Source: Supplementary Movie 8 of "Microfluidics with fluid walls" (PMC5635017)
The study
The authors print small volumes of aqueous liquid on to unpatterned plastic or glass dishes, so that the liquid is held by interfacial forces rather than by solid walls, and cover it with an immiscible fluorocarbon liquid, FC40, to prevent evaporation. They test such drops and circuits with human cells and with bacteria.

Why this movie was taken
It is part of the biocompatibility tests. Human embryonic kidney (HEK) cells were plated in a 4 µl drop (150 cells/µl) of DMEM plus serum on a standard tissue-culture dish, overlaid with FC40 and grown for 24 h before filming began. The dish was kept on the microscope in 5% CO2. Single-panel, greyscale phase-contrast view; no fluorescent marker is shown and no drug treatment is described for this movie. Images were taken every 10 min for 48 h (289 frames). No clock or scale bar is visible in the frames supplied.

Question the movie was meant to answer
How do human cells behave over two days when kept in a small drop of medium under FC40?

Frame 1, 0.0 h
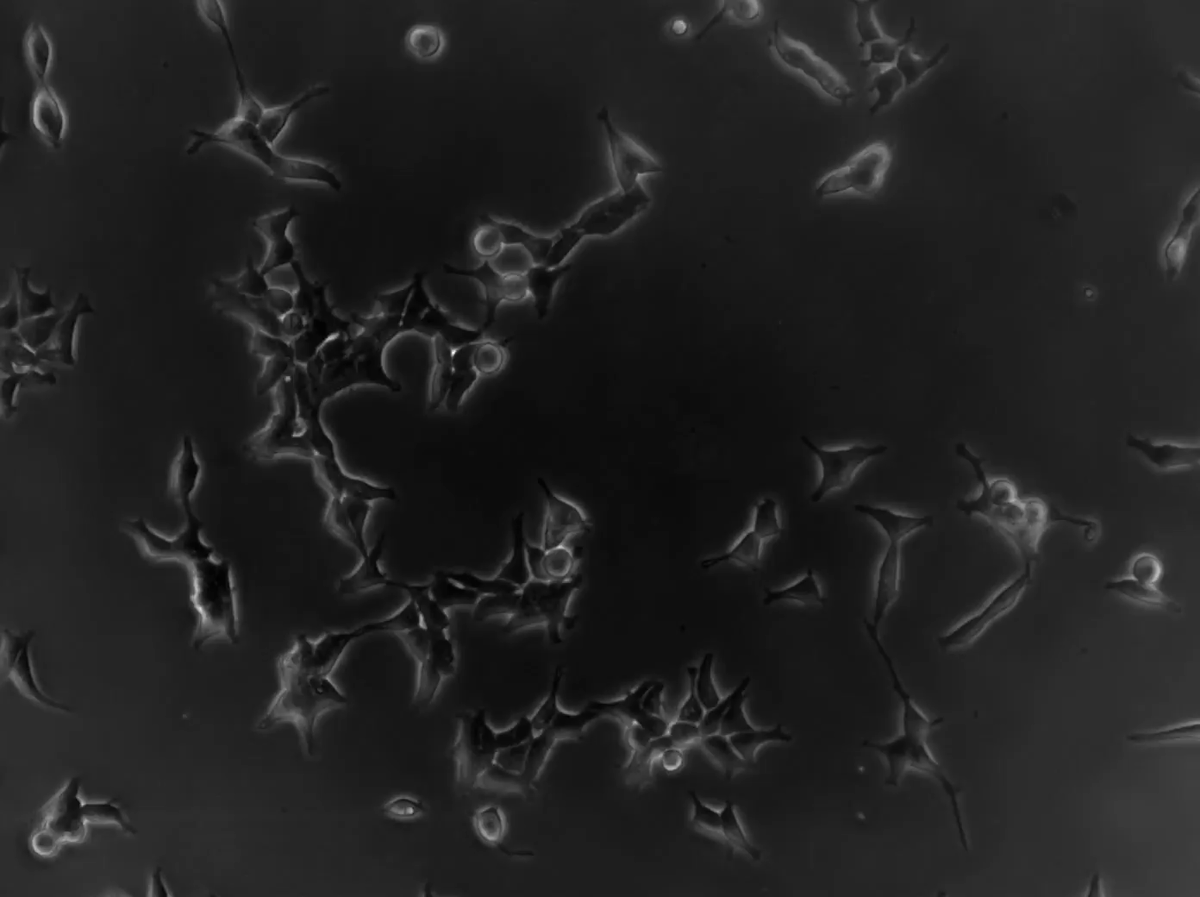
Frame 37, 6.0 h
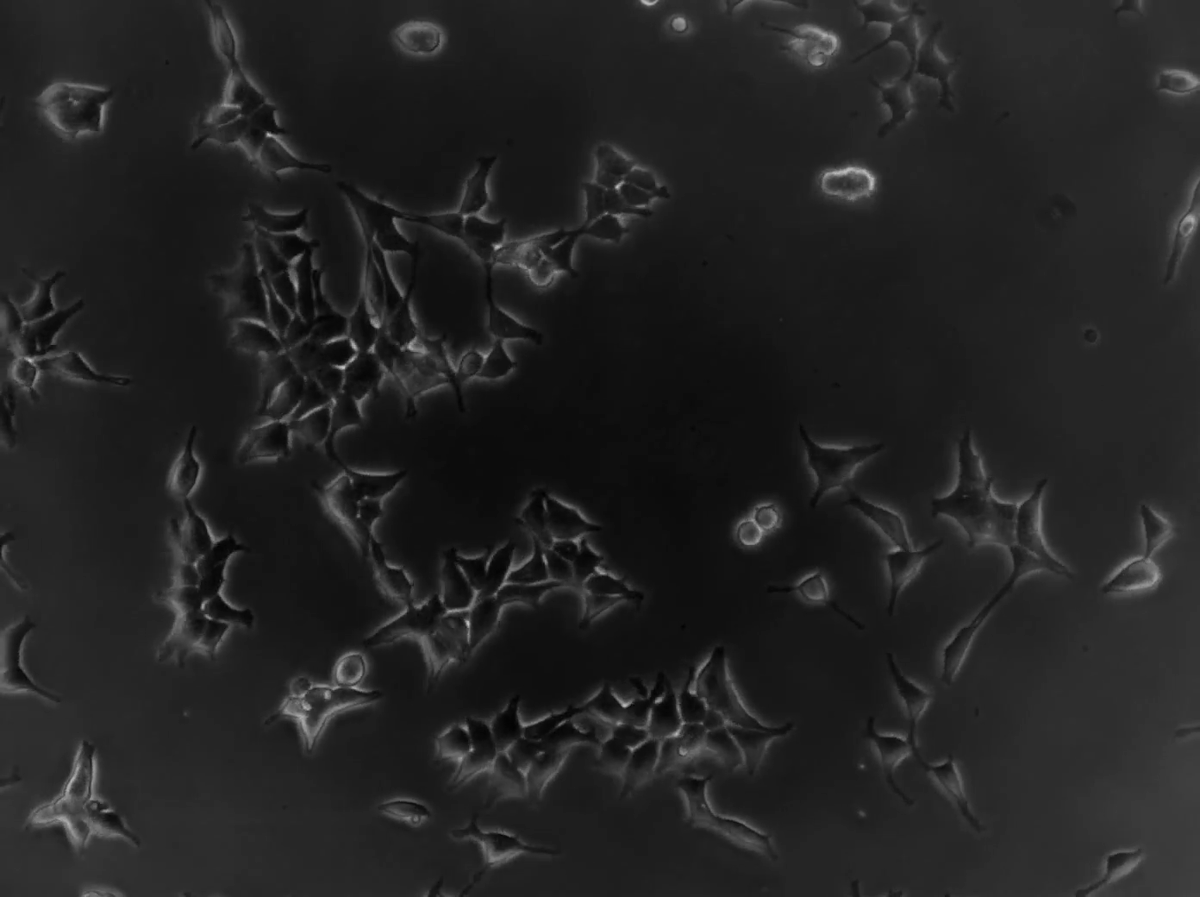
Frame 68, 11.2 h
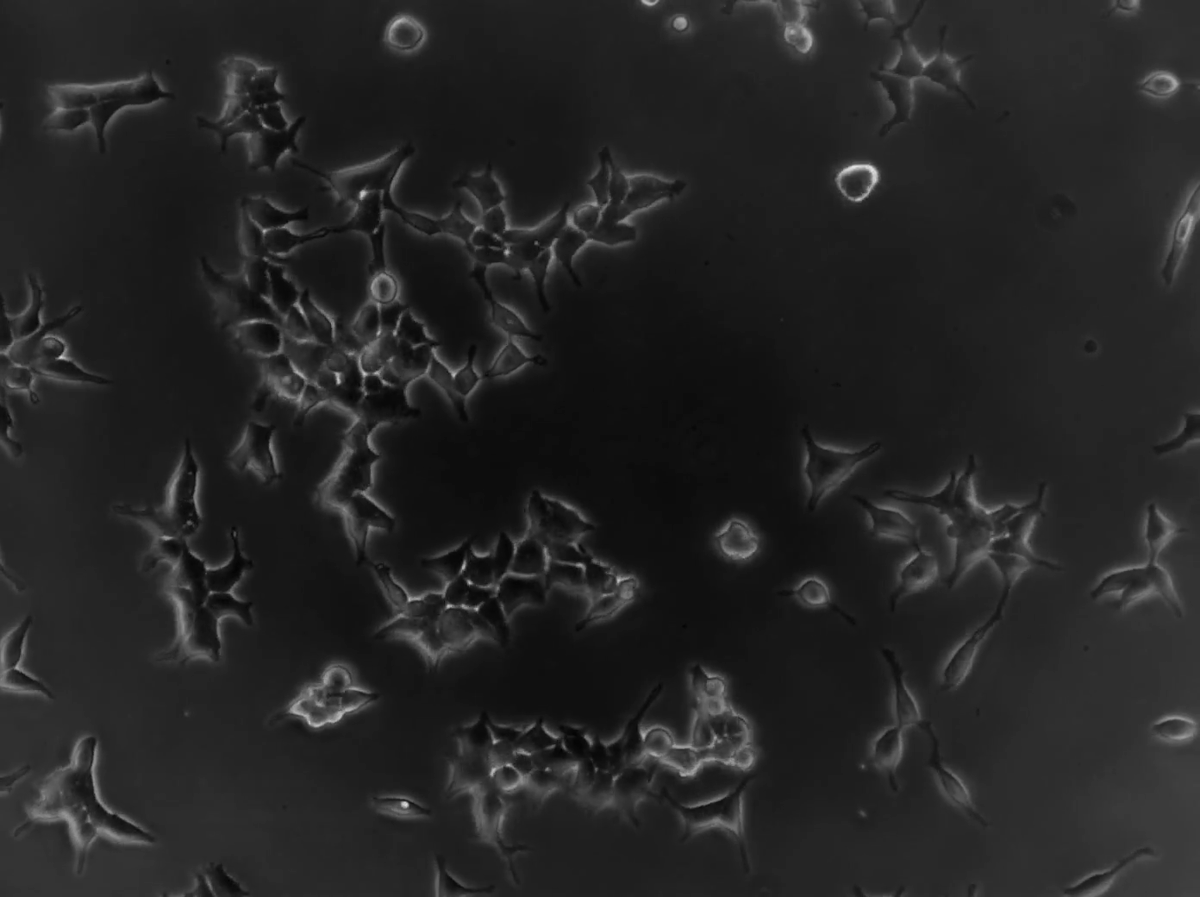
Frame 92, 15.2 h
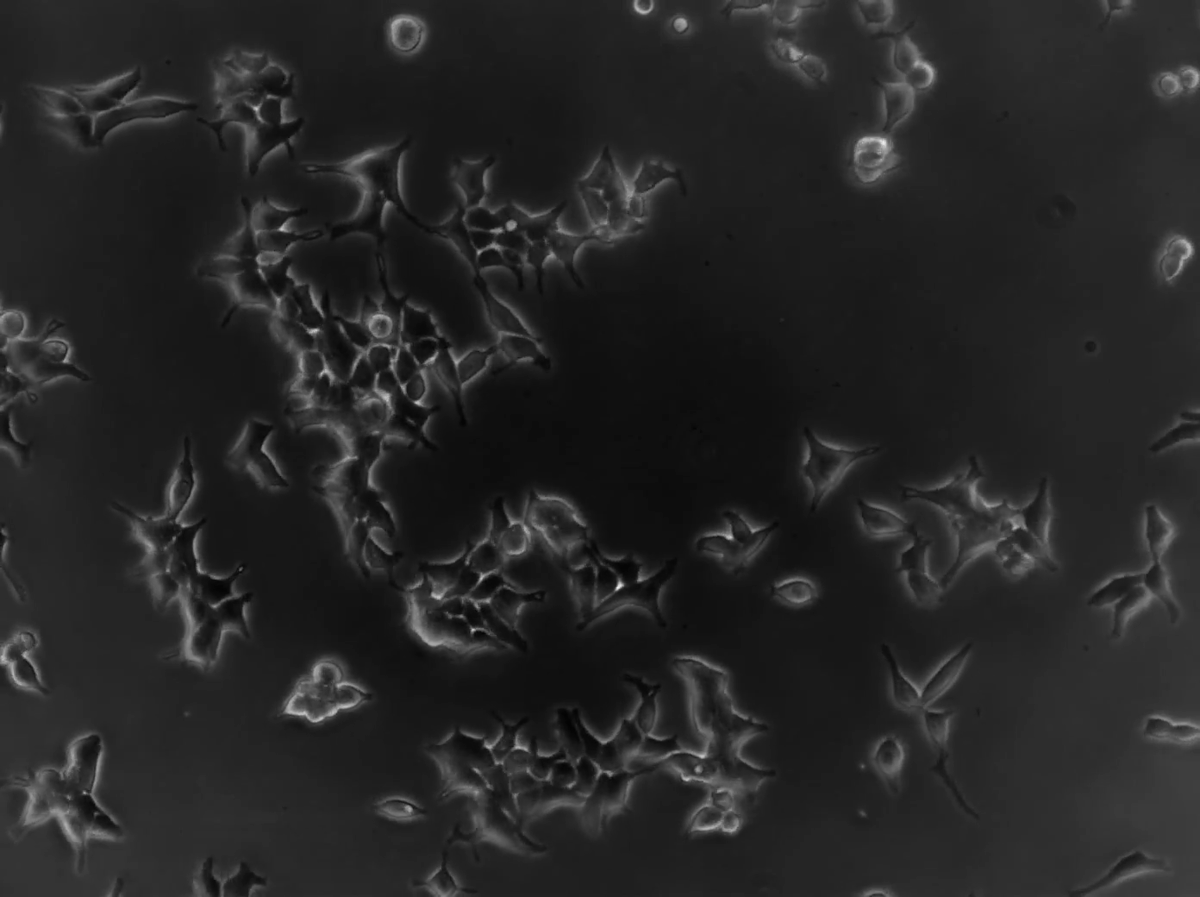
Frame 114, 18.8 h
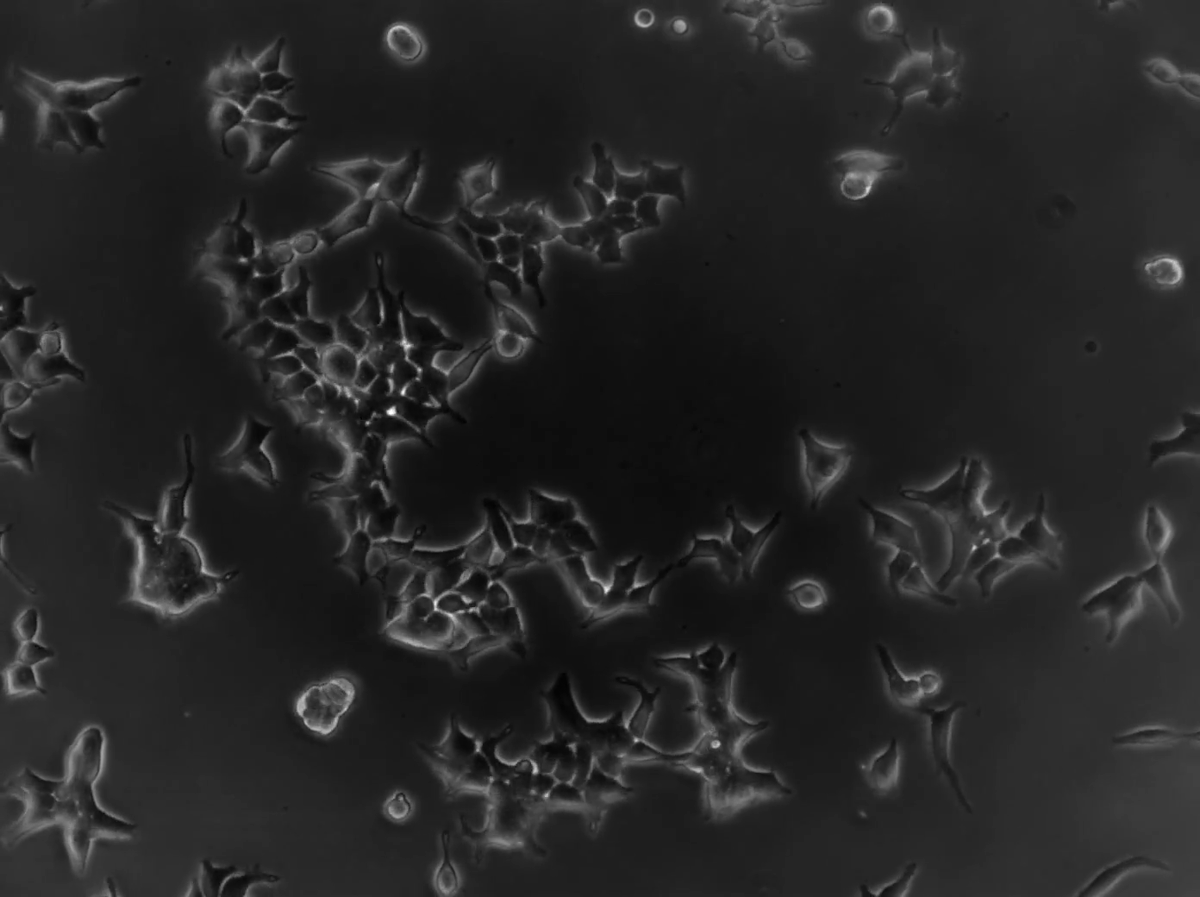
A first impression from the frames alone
A cell that rarely spreads appears to become a small multi-lobed colony. Seen: one spread cell at 0.0 h is compact and bright by 1.3 h. It stays in nearly the same place and compact in almost all sampled frames. It is irregular at about 11 h, a doublet by about 20.5 h, persistently two-lobed at 24.7 to 37 h, three-lobed by about 42.5 h, and a small cluster with some spread edge at 48 h. Notes 1 to 13 follow it only to 6 h and call it poorly attached or stressed. Inference: it may keep growing and dividing with very little spreading, and regain adhesion only once it is a cluster. HEK293 derivatives are known to grow in suspension, so anchorage-independent cycling is plausible. Doing this on plastic where neighbours spread would be a useful within-dish contrast. The lobes could instead be blebs or fragments.

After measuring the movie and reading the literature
Loosely attached kidney cells become small clump
In one isolated body, a loosely attached human kidney cell (or pair of cells) stays mostly rounded for two days and becomes a clump of about four or five units, one of which finally flattens on to the dish.

What cannot be tested comes first: there is no nuclear, viability or adhesion marker, so whether the lobes are dividing cells is unproven. This is one body in one movie, and neither of two other compact bodies in the field repeats it.

The body is real and can be followed throughout, without drift or repeated frames. The simple story, one unspread cell growing into a colony, does not survive. In the first two frames it is flat, with a line dividing a thin part from a thick part; it retracts by 0.3 h. It may have been two cells from the start. It then blebs violently and at 8.7-9.8 h shows two unequal spheres. By 11.2 h there is one outline again: one unit climbed over the other, or a division failed. Around 15 h a flat part appears beside a round one, and at 17-19.5 h there is plainly a spread cell with a round partner, which the first reader missed. At 19.7 h the spread part retracts and shows two compartments. Three lobes are clear near 25 h, about four after 34 h, and about five at the end, one ragged. A sphere that was round for 6 h spreads within about an hour at 43 h.

Area medians are 2394 px early, 2012 px at 11-15 h, 3096 px at 20-24 h, 2813 px at 24-30 h and 5183 px at the end. Nothing is gained before 19 h, and part of the last rise is spreading. The whole field's covered area nearly doubles too.

Against my own reading: no clean mitosis was seen for any new lobe, although two other cells in the field visibly round and become two. The automated gap test did not exclude a joining cell; by eye no cell body crossed at closest approach.

The best reading is weakly attached HEK-293 cells that cohere, move over each other, spread for a time and may divide once or twice. Because units spread on plastic, this is not shown to be anchorage-independent growth.

Fig. 4a prints the first and last frames, and the paper says only that cells grow normally. HEK293 are described as loosely adherent, and this reporter line clones normally under FC40. Multilobed bodies with stalled, sometimes reversed division are published for suspended cells, so little is left as new. A nuclear marker would decide it.

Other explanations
1. Two founder cells from the start (a subset of the best explanation), about 0.5. For: internal boundary in f1-2, two-part outline at f20-36, two spheres at f53-60, no net area gain before 19 h. Against: the f1 boundary could be one cell with a thin lamella.
2. One cell that divides unequally at about 8.5 h and then fails cytokinesis by 11 h, about 0.15. For: blebbing, furrow, small sphere lost into one outline. Against: the small unit may climb over or under its neighbour; two units reappear by 15 h.
3. All lobes are blebs or fragments of one dying cell, about 0.1. For: repeated violent blebbing, a ragged last piece, no clean mitosis, and a nearby round doublet that balloons. Against: area grows, lobes persist for hours, two units spread.
4. Neighbouring or floating cells join, about 0.1. For: the upper neighbour's process comes within a few pixels at f78-90; a floating cell could land between frames. Against: no cell body seen crossing at f78-102 and f130-166 or in the sparser wide views. Automated gaps fall below 12 px in 29 frames, some of them the body's own split mask, so the gap test failed to exclude joining.
5. Imaging artefact (drift or splice): excluded.

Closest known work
Nearest: PMC3741384 (opened): cells with a defective G1 checkpoint cycle in suspension as bi- and multilobular bodies with cytokinesis stalled near abscission; on re-attachment most finish division, and some lose the constriction and become binucleate. Same: multilobed compact bodies, lobes that seem to merge, later attachment. Differs: GD25 and other selected lines in suspension, with stained nuclei and midbodies; here HEK-293 partly attached to plastic, unlabelled. Left as new: only one anecdotal trace of a weakly attached HEK-293 clump; no new principle.
PMC7728786 (opened): HEK293 are loosely adherent; no single-cell following.
PMC7709972 (opened): the same HEK reporter line clones under FC40 as efficiently as conventionally; shape not described in the passages read.
PMC4525692 (opened): mechanics of adherent versus suspended HEK293; no lineage.
PMC13316624 (abstract only): HEK cells tend to aggregate in suspension.
PMC12191188 (abstract only): cytokinesis of unattached mesenchymal stem cells.

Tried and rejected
A gradient mask merged the body with its upper neighbour; its areas are not used. A tighter mask was used, with 6 missing frames and some splits; its slope fit crashed and was redone in a check. The automated gap test did not exclude joining (29 frames below 12 px); joining was checked by eye closely only at f78-102 and f130-166. Nuclear counting, viability and detachment could not be tested. 'Rarely spreads' needed correcting: a spread cell is present for about 2.5 h at 17-19.5 h and for the last 4-5 h. Other movies were not opened because none is described as showing human cells.

